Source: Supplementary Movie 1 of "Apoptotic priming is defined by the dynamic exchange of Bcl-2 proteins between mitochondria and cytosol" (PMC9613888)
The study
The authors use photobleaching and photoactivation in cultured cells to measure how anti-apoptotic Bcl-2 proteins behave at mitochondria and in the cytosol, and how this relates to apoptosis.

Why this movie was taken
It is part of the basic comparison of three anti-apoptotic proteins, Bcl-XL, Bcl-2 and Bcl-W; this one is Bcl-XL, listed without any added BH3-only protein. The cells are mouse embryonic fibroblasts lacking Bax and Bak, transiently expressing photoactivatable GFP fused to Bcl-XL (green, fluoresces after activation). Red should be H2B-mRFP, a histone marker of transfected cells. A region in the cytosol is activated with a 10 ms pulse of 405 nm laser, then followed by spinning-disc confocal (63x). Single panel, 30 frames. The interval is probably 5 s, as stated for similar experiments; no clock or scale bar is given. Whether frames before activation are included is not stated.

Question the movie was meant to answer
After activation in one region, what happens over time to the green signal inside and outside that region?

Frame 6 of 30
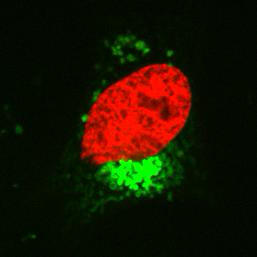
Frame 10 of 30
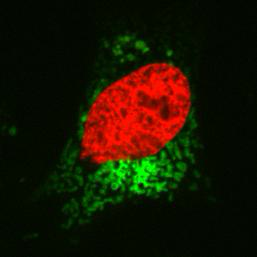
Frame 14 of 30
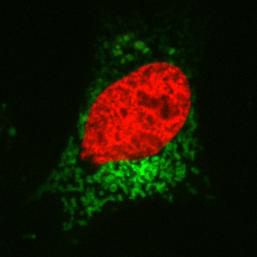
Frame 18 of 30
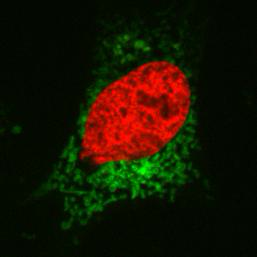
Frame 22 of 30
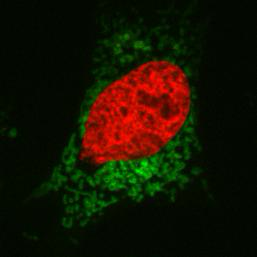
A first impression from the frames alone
Bcl-XL spreads as a slow near-before-far front, as if repeatedly recaptured by mitochondria on the way. Seen: mitochondria beside the patch and in the extension brighten within a few frames of activation and level off by about frame 18. Mitochondria across the nucleus become distinct only around frames 12-18 and keep gaining after the extension has stopped. Mitochondria move too little to carry the label. Established: a free soluble protein of this size should cross a cell in seconds. Inference: the delay may reflect an effective diffusion slowed by release and rebinding, so local mitochondrial density would set how far Bcl-XL travels before it docks. The nucleus as an obstacle, or lateral diffusion along connected membranes, could also produce the delay.

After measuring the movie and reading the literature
Bcl-XL reaches nearby mitochondria before distant ones
In the one Bcl-XL cell measured, label from a lit-up patch reached nearby mitochondria within seconds and those across the nucleus about 50 seconds later, and the movie cannot tell whether the protein was recaptured repeatedly on the way or released once and simply diffused.

A patch of cytoplasm below the nucleus of a fibroblast was activated so that its Bcl-XL became fluorescent, and the label was followed as it left and docked elsewhere. The first reader saw nearby mitochondria brighten before distant ones and suggested that Bcl-XL is held up by repeated recapture.

The tests that would decide this, free PA-GFP, tail-less Bcl-XL and a fixed membrane marker in matched cells, do not exist among these movies. The test I could run, model fitting, did not favour recapture.

The order of arrival is real in the one Bcl-XL cell measured. Half-rise of green by path length around the nucleus is about 3-5 s beside the patch, 15-23 s at intermediate distance and 51-53 s beyond the nucleus, 22-29 um away. Bootstrap intervals for nearest and farthest bins do not overlap, though neighbouring bins do and two are out of order. The far side starts at frames 8-10, earlier than the eye suggests. The labelled patch does not sit exactly under the box drawn in Fig. S1B, so absolute distances are uncertain.

The mechanism is untested. An instantly mixed cytosol is excluded. Simple diffusion needs 1.5-3 um2/s, low for a soluble protein, which could mean slowing by binding. But slow release, at about 0.02 per second, then ordinary diffusion at about 10 um2/s and permanent docking fits equally well (SSE 1.57 against 1.74; repeated). The small difference does not rank them, since the single-release model had more freedom. Against single release, rings just outside the patch rise and then fall after bleach correction, as if docked protein were let go again; blur from the fading patch could mimic this. Every model needed free amplitudes by distance, so no rates are claimed.

Of five other movies opened, one shows a clear slow front (Bcl-2), two a partial one (Noxa, not monotonic; Bcl-W, only in its farthest bin), and two cannot be used for timing (tBid, too weak; Bad, segmentation failed). With one cell each and different shapes, differences between proteins are not established. With Noxa, apparently isolated mitochondria across the nucleus become labelled, favouring a cytosolic route.

The paper shows this cell in Fig. S1B but plots only loss from the patch. Earlier work with photoactivated Bax measured docking in a second region and showed that released Bax docks again (PMC3594749). What is left as new is the measured order of arrival for Bcl-XL in one cell. It is an expected consequence of release, diffusion and capture, so I score it low.

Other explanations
1. Repeated release and recapture as the main cause of the far delay: about 35%. For: one-species diffusion needs an effective 1.5-3 um2/s, low for a soluble protein; falling rings near the patch; Bcl-W, with similar patch-loss half-time (13 against 17 s, Fig. 1B), reaches 110-140 px in about 5 s. Against: single release fits as well; the Bcl-W comparison is 1 cell against 1 of different shape, with label already there in frame 6, and the Bcl-W pure-diffusion fit (2-3 um2/s) is hardly faster than Bcl-XL.
2. Path round the nucleus and cell shape: included in every model. With D = 10, L2/2D over 29 um is about 40 s. A large share of the delay in any account.
3. Lateral diffusion along connected mitochondria: about 5%. Mitochondria look short and separate; with Noxa (1 cell) tubules apparently isolated in this plane turn green by frames 10-14. Links out of plane are not excluded. tBid and Bad do not decide it, since mitochondria are fragmented there as well.
4. Movement of mitochondria: about 3%, judged by eye, not tracked.
5. Scattered 405 nm light or display artefact for the far signal: about 2%; it would be present in frame 6, but far onset is frames 8-10.

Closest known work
PMC9613888 (opened, passages): same cell, same release-to-cytosol conclusion; no arrival against distance.
PMC3594749 (opened, passages), nearest other paper: same kind of experiment with photoactivatable Bax; docking measured in a second region (t1/2 about 200 s for BaxS184V) and released Bax shown to dock again. Same: release and re-docking through cytosol. Differs: Bax, no distance-ordered front.
PMC7793866 (opened, passages): PRL-1 membrane pool refilled by fast cytosolic diffusion; quotes GFP at 25-30 um2/s. Other protein and membrane.
PMC3158749 (opened, passages): protein diffusion in whole-cell geometry; numerical values lost in the text returned.
PMC8205911, PMC1635038 (not opened, search summaries): reaction-diffusion FRAP models with binding.
Left as new: only the measured order of arrival for Bcl-XL in one cell; the mechanism is not new and not shown.

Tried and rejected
Instant mixing (rejected by timing). Pure one-coefficient diffusion (SSE 2.8, worse than both two-step models; equal to them if only the three far bins are fitted, 0.29 against 0.24-0.29). Common amplitude (bad in every model). Rebinding set to zero with label staying diffuse (SSE 1.97-2.97; also contradicts the visible mitochondrial label). First granule mask wrongly took in the nucleus; bins remade. Contrast and mean rose together at the far side, so no haze-then-docking step is claimed. Best Bcl-W and Bcl-2 two-step fits sit at the edge of the tested D range (30 and 5), so those values are not used. Bad movie bins failed.

